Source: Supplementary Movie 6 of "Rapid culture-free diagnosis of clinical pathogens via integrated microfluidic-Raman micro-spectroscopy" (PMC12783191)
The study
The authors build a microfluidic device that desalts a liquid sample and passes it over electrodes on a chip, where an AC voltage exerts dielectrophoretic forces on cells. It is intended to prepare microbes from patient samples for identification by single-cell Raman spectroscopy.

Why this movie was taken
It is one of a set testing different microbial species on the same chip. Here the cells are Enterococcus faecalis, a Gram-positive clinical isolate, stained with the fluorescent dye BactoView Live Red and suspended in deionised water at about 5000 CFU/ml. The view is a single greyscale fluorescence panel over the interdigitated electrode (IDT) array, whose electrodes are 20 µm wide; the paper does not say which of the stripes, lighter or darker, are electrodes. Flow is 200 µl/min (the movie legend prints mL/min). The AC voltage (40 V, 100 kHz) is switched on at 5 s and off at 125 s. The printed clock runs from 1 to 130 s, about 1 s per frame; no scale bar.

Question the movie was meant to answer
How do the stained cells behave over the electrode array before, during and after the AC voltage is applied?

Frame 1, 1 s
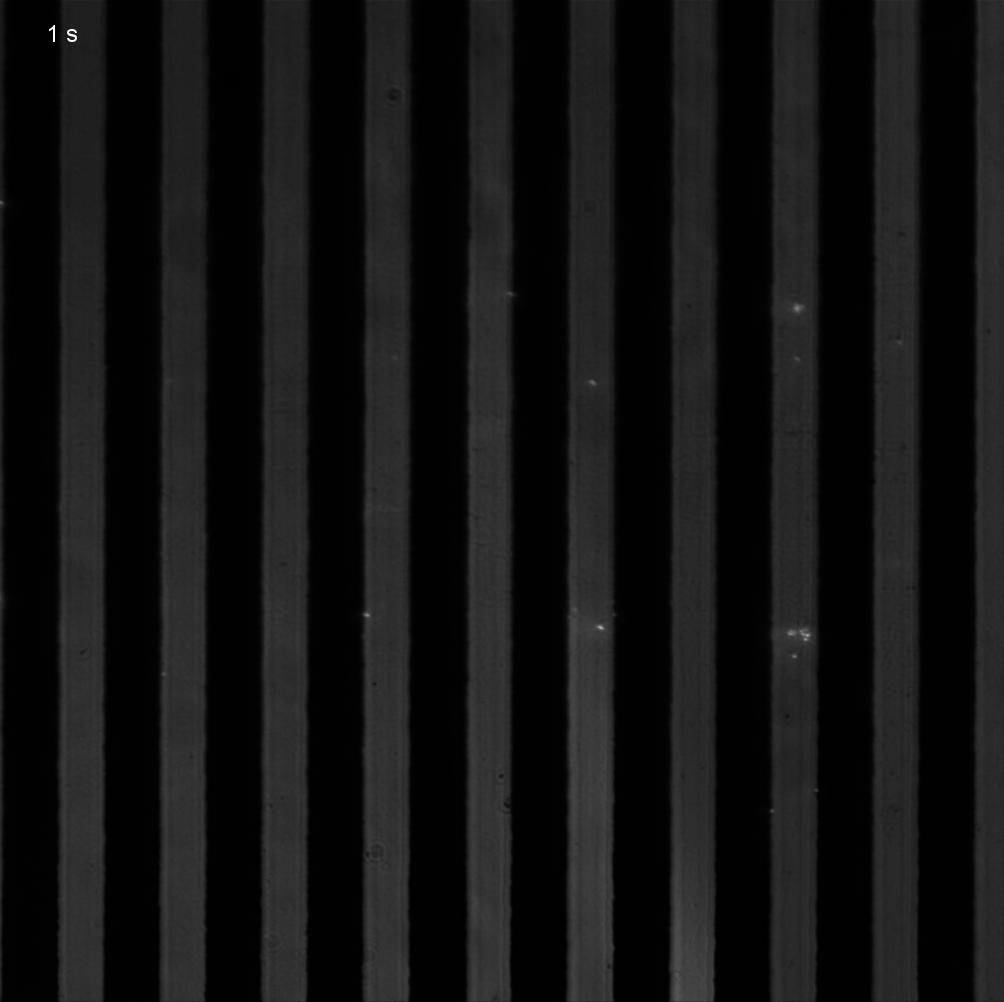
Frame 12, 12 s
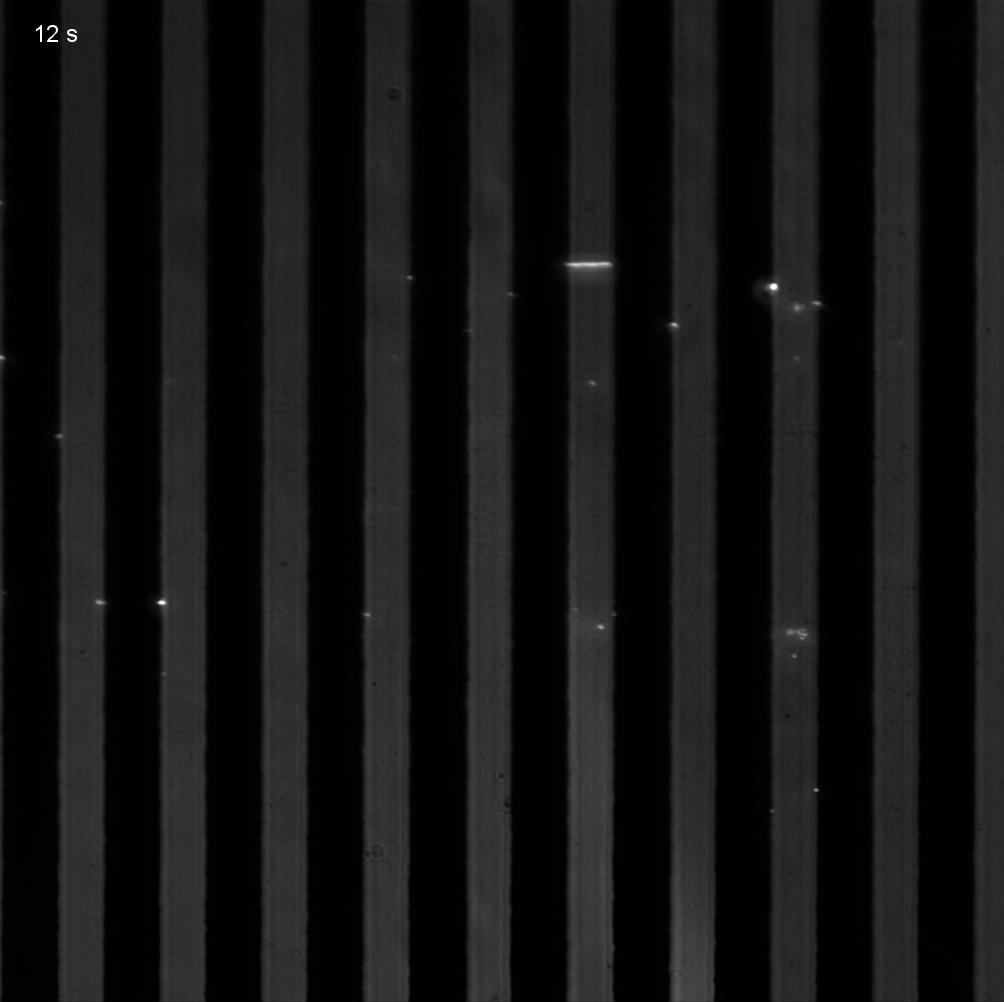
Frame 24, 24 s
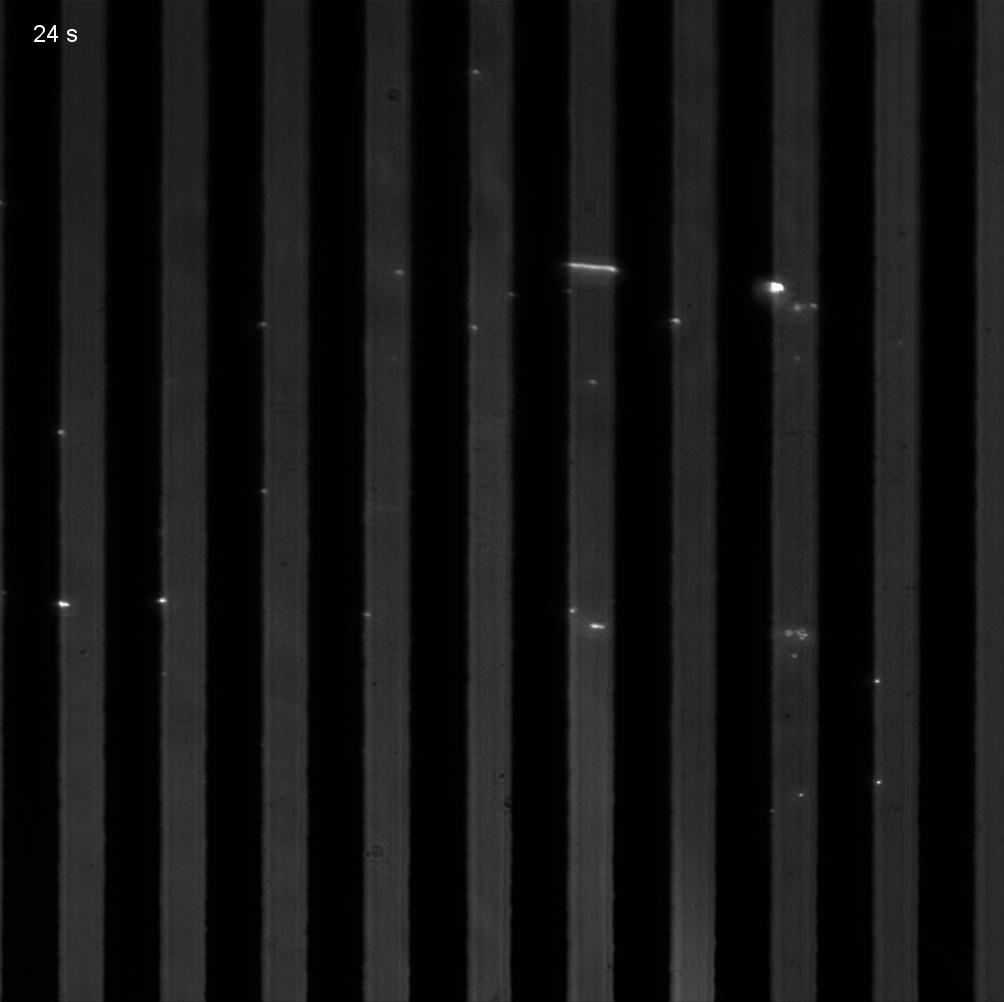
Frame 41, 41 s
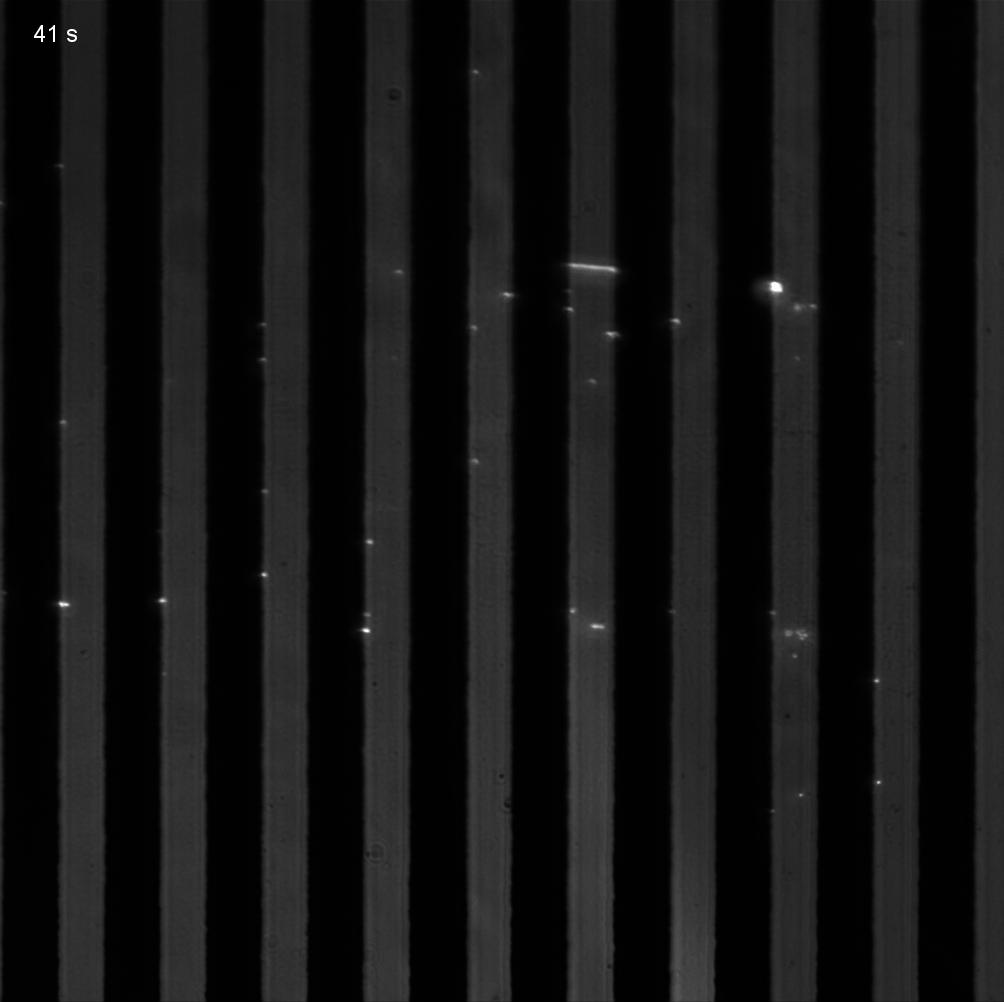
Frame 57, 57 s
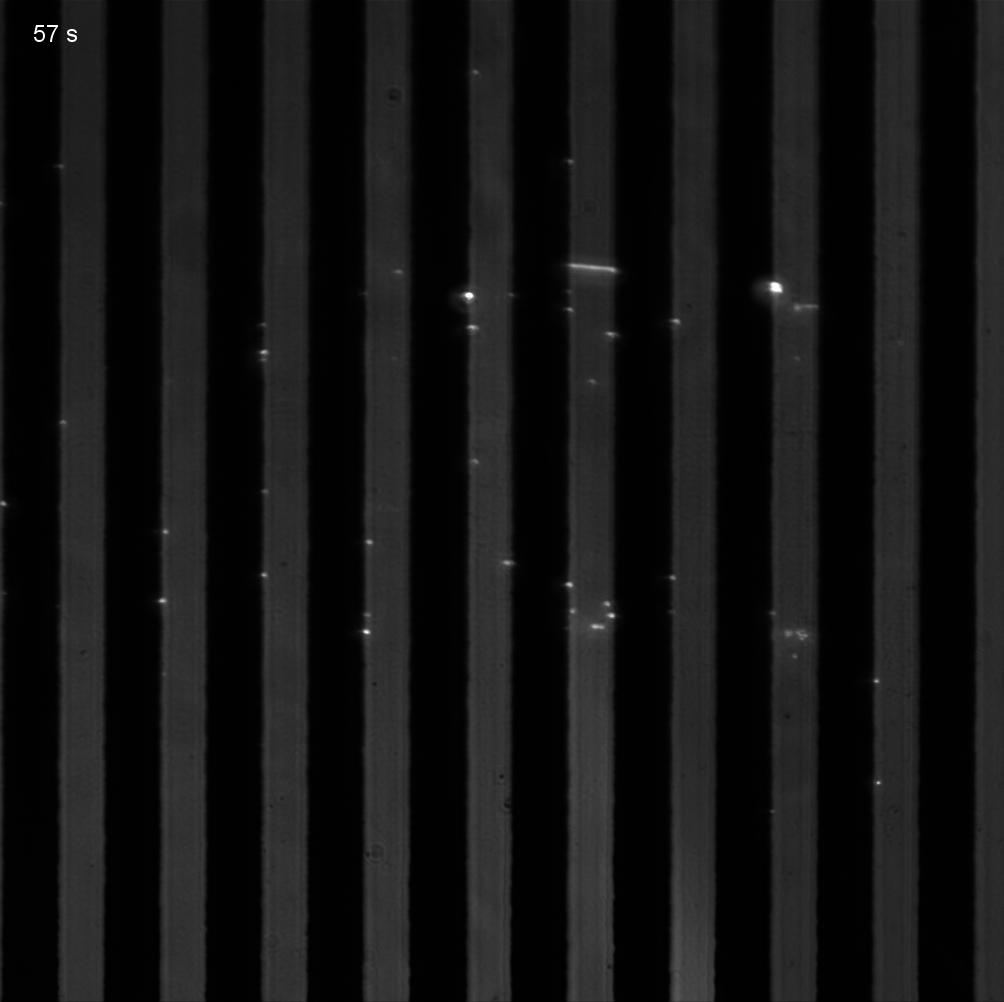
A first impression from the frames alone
Spots that sat still before the voltage disappear at switch-off with the field-held cells. Seen: two mid-stripe spots on the bar-bearing stripe are present at 1-4 s with the voltage off. They stay in place to 125 s (one brightens at 24 s) and are gone or nearly gone at 126-130 s. The old cluster also shrinks. Established: without the field, only adhesion or stagnation should hold a coccus against flow. Inference: if they were stuck before the field, field removal alone should not free them. Field exposure may have loosened adhesion, the field may have kept them in place while contact weakened, or switch-off may have brought a flow pulse or focus change. A splice in the movie is also possible. This bears on whether the chip releases cells that were already adsorbed.

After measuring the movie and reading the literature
Cells stuck beforehand leave at voltage switch-off
Six of the eleven original spots still on this chip when the AC voltage went off had sat still before it was ever applied, stayed through two minutes of field, and then left in the same camera exposure as the field-trapped cells, while the other five stayed.

The device should hold bacteria with an AC field and let them go when it is cut. A bacterium that sat still before the field was applied ought to be stuck by something else, and cutting the field should not free it. In Movie 6 many leave anyway. The cause cannot be settled here: there is no no-voltage run at the same flow and no proof of flow in the first five seconds.

The effect is real. Fourteen spots are steady in frames 1-5, eleven remain at frame 125, six of those are gone from frame 127 and five stay. The lost ones include both spots the first reader named on the bar-bearing stripe and part of the old cluster. They fade smoothly and hold position, so they are the same objects. Sharpness and registration do not change at switch-off, so this is neither focus nor a splice. Frame 126 straddles the event: newly trapped cells keep about 16% of their signal there, lost old cells 7-15%.

It is not general. Movie 7 loses one of nine, Movie 8 one of ten, Movie 2 none of one; Movies 5 and 9 offer no clear case. Movie 6 differs from these pooled (6 of 11 against 2 of 20, p = 0.012).

Why? Six of 30 old spots jump at least half a pixel at field-on, none in control intervals. Four of the six later leave, against four of the 24 that did not jump (p = 0.029). Within Movie 6 alone this link is not significant (p = 0.545), and half of the lost spots never jumped. The best reading remains loose attachment: the field re-seats the cell and carries the load, and shear removes it afterwards. The chief rival is that flow was weak before 5 s, so nothing needed loosening; my streak test could not decide. A flow change at switch-off also stays open, since the routine release in Fig. 2 stops the pump with the voltage.

The paper reports release of captured E. coli and efforts to limit random adhesion; I found no treatment of cells already attached. Fig. 3e gives capture only, and Fig. S4 shows old spots at 0 s but ends before release. The nearest opened work is electrical detachment from ITO, then reversible tethers and DEP bond rupture. Practical point: counts of released cells can include cells that were there before the run.

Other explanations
1) Flow absent or slower in the first 5 s (about 25%). The cells would never have faced full shear without the field, so nothing needed loosening. For: nothing in the movie or the text read proves flow in 1-5 s; the displacement of some survivors fits it too; a streak search found none, but it had no working positive control for streaks and says nothing. Against: captures begin within seconds of switch-on. At the printed rate in a 1 mm x 30 um channel (Fig. S5 says 2 mm wide), mean speed is of order 0.05-0.1 m/s and wall shear 10-20 Pa (hand-calculated).
2) Transient or flow change at switch-off, or released cells hitting attached ones (about 20%). For: all losses fall in one exposure, none in 127-130; the routine release in Fig. 2 couples voltage off with pump off, and the movie does not show what the pump did. Against: isolated spots such as (382,592) and (810,771) leave too, and neighbours 16 px apart have different fates.
3) Ordinary random detachment (<2%). Three were lost in about 120 s of field, none in frames 1-5 or 127-130; six of 11 in one frame is far above that rate.
4) Focus step, splice or bleaching (<3%). Contradicted by edge sharpness, registration, in-focus survivors and partial-exposure ghosts.
5) Field already on at 1-5 s (about 5%). Against: jumps of old spots and first captures begin at frame 6.

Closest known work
Nearest: PMC3695320 (opened at passages): microbes attached to an ITO electrode are detached by a small 9-MHz triangular potential over 60 min. Same: an alternating signal frees attached cells. Differs: attached by DC potential, millivolts, detachment during the signal, not at its removal.
PMC5491521 (opened at passages): cocci adhere by multiple reversible tethers that detach and re-attach. Same: attached cells shift without leaving. Differs: no field, whole cells do not detach.
PMC5677021 (opened at passages): ramped DEP force on interdigitated electrodes ruptures particle-surface bonds. Differs: beads, negative DEP, rupture as the field rises.
PMC3980310 (listing only): potential-controlled attachment and detachment of animal cells.
Left as new: the timing, cells present before the field leaving together with captured cells at its removal, in 6 of 11, 1 of 9 and 1 of 10 spots.

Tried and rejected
Focus step, drift and splice. Replacement of old cells by new ones (smooth fading and position). Texture mistaken for cells (non-fading marks excluded). Field-on displacement as a predictor of loss: not significant within Movie 6, modest when pooled. Streak search for flow before the field (uninformative). Matching old spots to residues in other movies of the same chip region (no clear match). A first fixed-threshold census picked up stripe-edge texture and was replaced; a check returned nothing and part of a check failed and was redone in a check. Literature searches gave no report of pre-attached cells leaving at DEP switch-off; only titles and openings were seen for most hits.

